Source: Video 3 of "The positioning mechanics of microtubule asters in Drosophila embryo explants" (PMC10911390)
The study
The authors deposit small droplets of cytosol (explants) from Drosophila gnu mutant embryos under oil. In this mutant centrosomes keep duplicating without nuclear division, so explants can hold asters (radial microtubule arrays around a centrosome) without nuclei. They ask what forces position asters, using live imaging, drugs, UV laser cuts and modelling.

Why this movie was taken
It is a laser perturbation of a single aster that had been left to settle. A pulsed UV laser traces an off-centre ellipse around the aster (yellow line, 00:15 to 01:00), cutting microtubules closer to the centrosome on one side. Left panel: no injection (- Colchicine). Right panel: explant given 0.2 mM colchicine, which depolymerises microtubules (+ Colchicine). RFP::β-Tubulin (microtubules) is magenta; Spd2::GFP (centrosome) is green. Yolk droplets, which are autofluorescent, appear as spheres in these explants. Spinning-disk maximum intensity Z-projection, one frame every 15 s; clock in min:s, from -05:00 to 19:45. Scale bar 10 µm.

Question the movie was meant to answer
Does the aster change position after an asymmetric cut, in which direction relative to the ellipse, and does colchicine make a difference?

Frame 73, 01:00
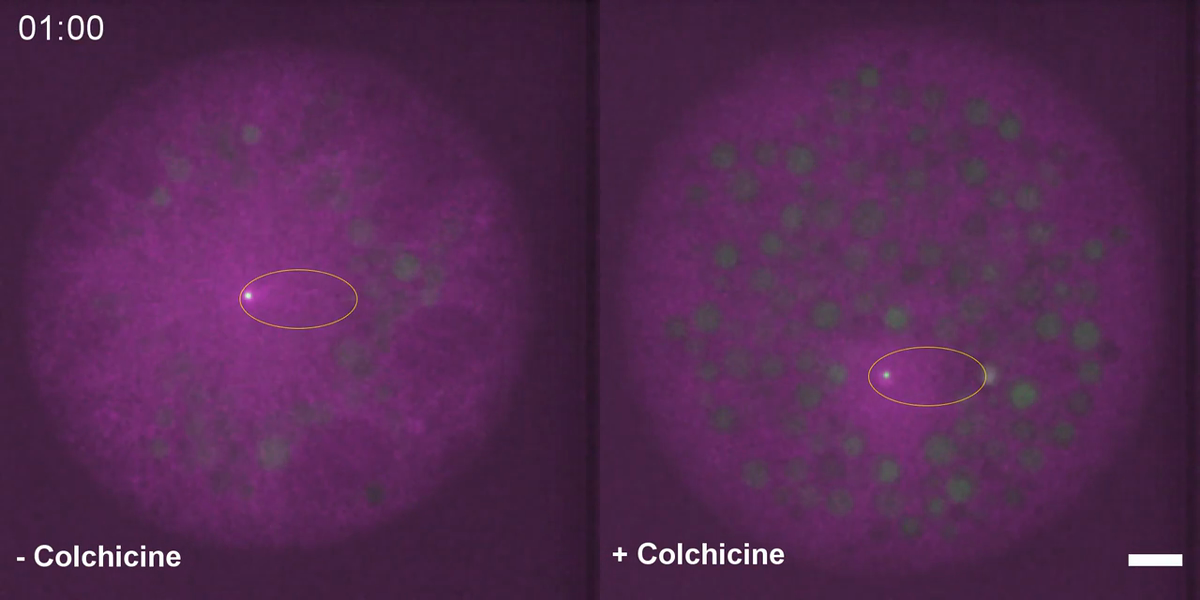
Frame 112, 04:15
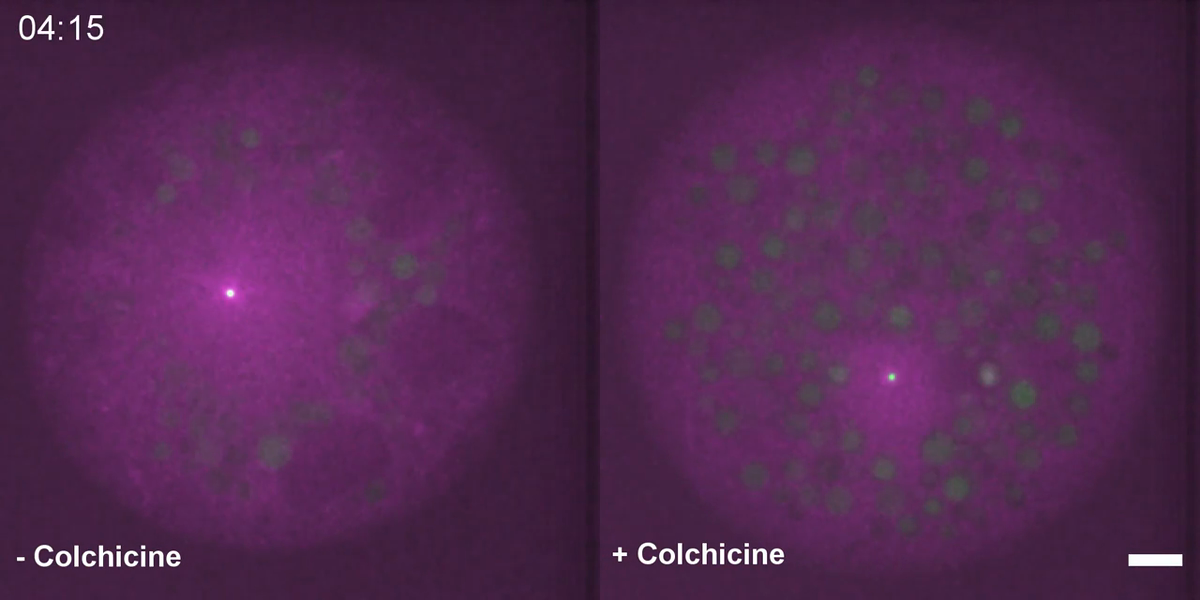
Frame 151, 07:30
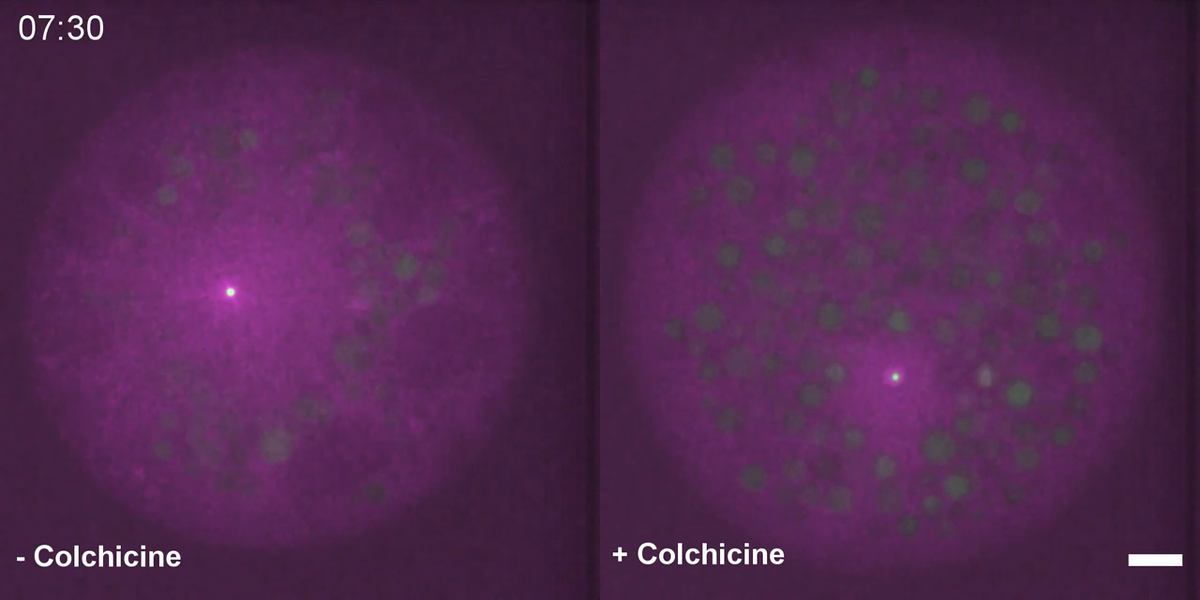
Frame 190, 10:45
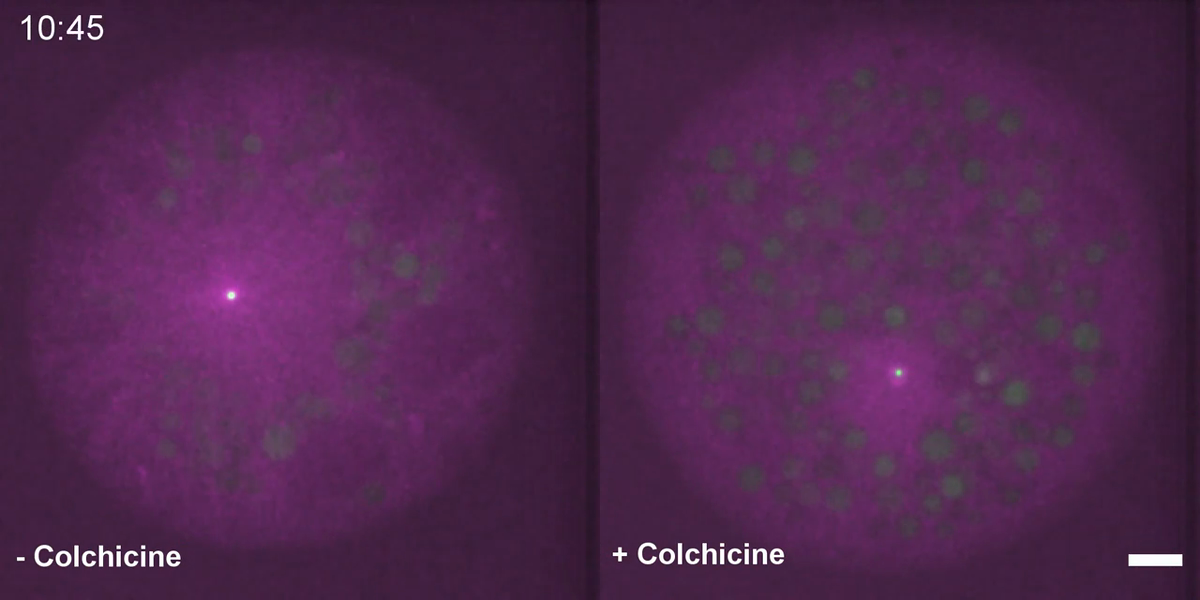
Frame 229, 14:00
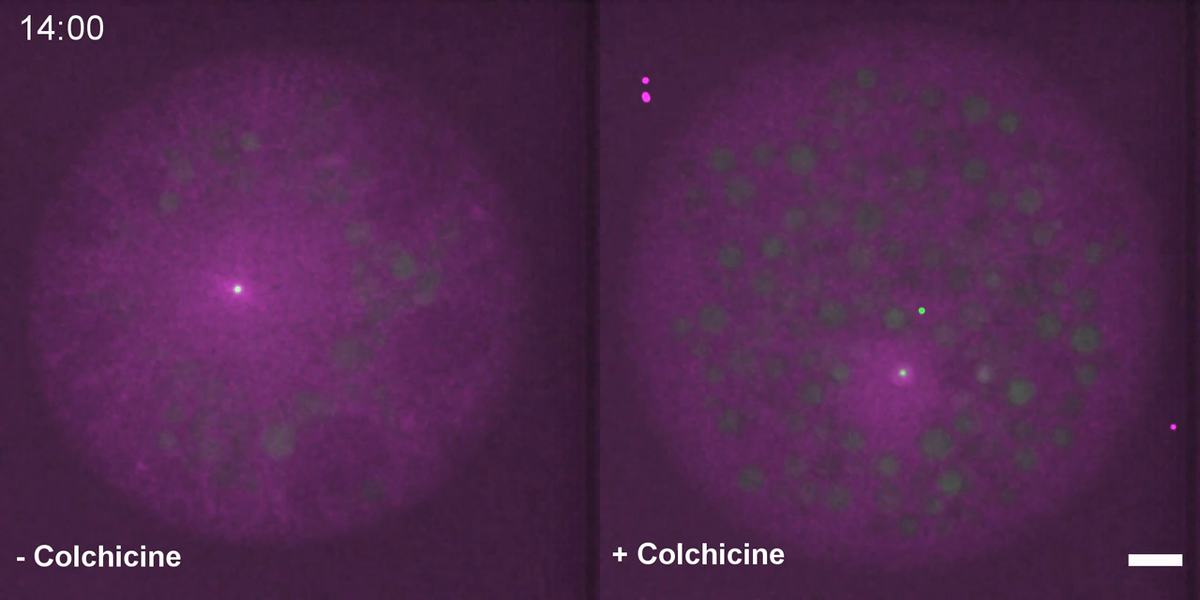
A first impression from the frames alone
Yolk droplets around the untreated aster slowly converge from several sides, with little sign of this in colchicine. Seen: by eye on the contact sheets, recognisable droplets on four sides end about 1-3 µm nearer the middle than at the start. Most of the top and bottom convergence comes after about 04:15. Peripheral yolk in the colchicine explant shows little matching convergence. The notes compared yolk over short intervals and called its motion mixed, so a slow convergent component could have been missed. Inference: this could be minus-end-directed transport along regrowing microtubules, contraction of an actin or microtubule gel, or explant shrinkage. Organelle transport toward the centrosome would imply reaction forces that pull on the aster, which matters for a pushing-only reading.

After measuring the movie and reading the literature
Yolk moves inward mostly because the drop contracts
Yolk droplets around the untreated aster creep inward by about a micrometre over 18 minutes, but the edge of the drop also draws in on all sides and accounts for roughly half to nine tenths of that motion, so transport towards the centrosome is not needed for most of it.

The main uncertainty comes first. How much of the yolk motion the drop edge explains depends on how that blurred edge is defined: 88% with the steepest gradient, 54% with half-maximum intensity.

The motion itself is real. In the untreated explant 39 of 41 droplets moved inward after the cut, by a median of 1.2 µm, a 4.8% contraction of the yolk field, most of it after 07:30. Known imposed contractions were recovered accurately. The contrast with colchicine is of degree: 71 of 100 droplets moved inward there, with 1.3% contraction.

The edge of the untreated explant retracted in 8 of 8 sectors, late and together with the yolk (r = 0.97), while the colchicine edge hardly moved. The panel difference thus follows how much each drop contracted; with one drop per condition it cannot be assigned to the drug. The centre of the convergence lies, in x, near the middle of the drop and not at the displaced centrosome, although in y it matches neither. Across six trackable explants yolk and edge agree in sign in five; Video 1's two-aster drop disagrees and azide yolk lags its edge. In the Video 2 control, yolk and edge both expand by about 3% on the same schedule, although separating asters and injection confound that case.

Some results oppose a purely passive account. Yolk runs ahead of the edge by about 2.5-4 minutes, short-term changes in the two correlate weakly, and excess contraction remains in colchicine with either edge, and in the untreated drop with the half-maximum edge. A small contraction within the cytoplasm is therefore possible. In colchicine 64 of 89 residuals even point towards the centrosome, where long microtubules should be fewest. Dynein-driven transport is not excluded, but it predicts the opposite contrast in those residuals.

Seen: yolk and edge both contract. Inferred: the drop carries most of the yolk. Untested: whether water loss (known for drops under oil), retraction on the glass or an actin gel drives it.

The paper plots yolk during aster migration and aster displacement after the cut, but not this. By inference, of the aster's 3.2 µm rightward return (x 230 to 247 px) about 0.5 µm could come from a 4.8% contraction. In this one explant that leaves most of the return unexplained by shrinkage, and gives no reason to question the pushing conclusion.

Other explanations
1. Internal contraction of the cytoplasm (e.g. actin gel), pulling yolk and perhaps the rim: about 25% as main cause, more as a minor component. For: yolk leads the rim; excess strain in both panels with the half-maximum edge and in colchicine with either edge; Video 2 colchicine also contracts (-0.75%, rim -0.14 to -0.58%). Against: untreated excess is not significant with the gradient edge; dome geometry or drift could create it; no actin image or inhibition exists.
2. Dynein transport of yolk towards the centrosome: about 8%. For: stronger in the untreated panel; constant-speed models aimed at the centrosome fit as well as those aimed at the explant centre (SSE 748 vs 738; scaling 841 vs 781; 24 droplets); 30 of 41 residuals are inward to the explant centre with the half-maximum edge. Against: strain centre in x excludes the centrosome; residual relative to centrosome was +0.16 ± 0.15 µm untreated (gradient edge, 17 of 37 inward) but -0.26 ± 0.06 µm in colchicine (64 of 89 inward), the reverse of the prediction. Residual towards the centrosome was not retested with the half-maximum edge. Video 2 control yolk moves outward, but aster separation and injection confound that comparison.
3. Tracking or bleaching artefact: about 2%. Against: a check controls; leaving out each quadrant gives -4.5 to -5.5%. Bleaching could bias the rim measure rather than the yolk tracks.

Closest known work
PMC10911390 (source, opened): same explants with yolk tracking; differs by reporting exclusion and streaming, not slow convergence or shrinkage.
PMC2553557 (opened): aqueous drops under oil lose water and shrink, over days, in much larger protein drops. Makes shrinkage plausible; does not establish the rate here.
PMC7759381 (passages opened): frog extract organelles move inward by dynein at the growing aster edge then mostly halt, and cytoplasmic networks co-move. Nearest to the transport reading; differs in system, size and presence of motor tests.
PMC7173961 and PMC7295813 (abstracts only): actomyosin contraction in extract droplets, nearest to the gel reading.
Left as new: only the measurement that these drops contract and yolk follows, possibly with a small excess.

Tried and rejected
The first tracking run started with the ellipse still drawn and was not used. A check gave no output and was rerun. The claim that no inward residual is left after rim correction is withdrawn: it holds only for the gradient edge in the untreated drop, and the colchicine drop has an inward residual. Spatial model comparison was not discriminating. Brighter subsets gave -5.1, -6.0 and -6.6% (24, 17, 9 droplets), larger than the full set. Video 1 single aster (fit rms 20 px) and Video 4 (18 of 81 tracks survived) rejected. Searches found no report of shrinking Drosophila explants. Not possible here: dynein or actin inhibition, uncut drops, drop height.

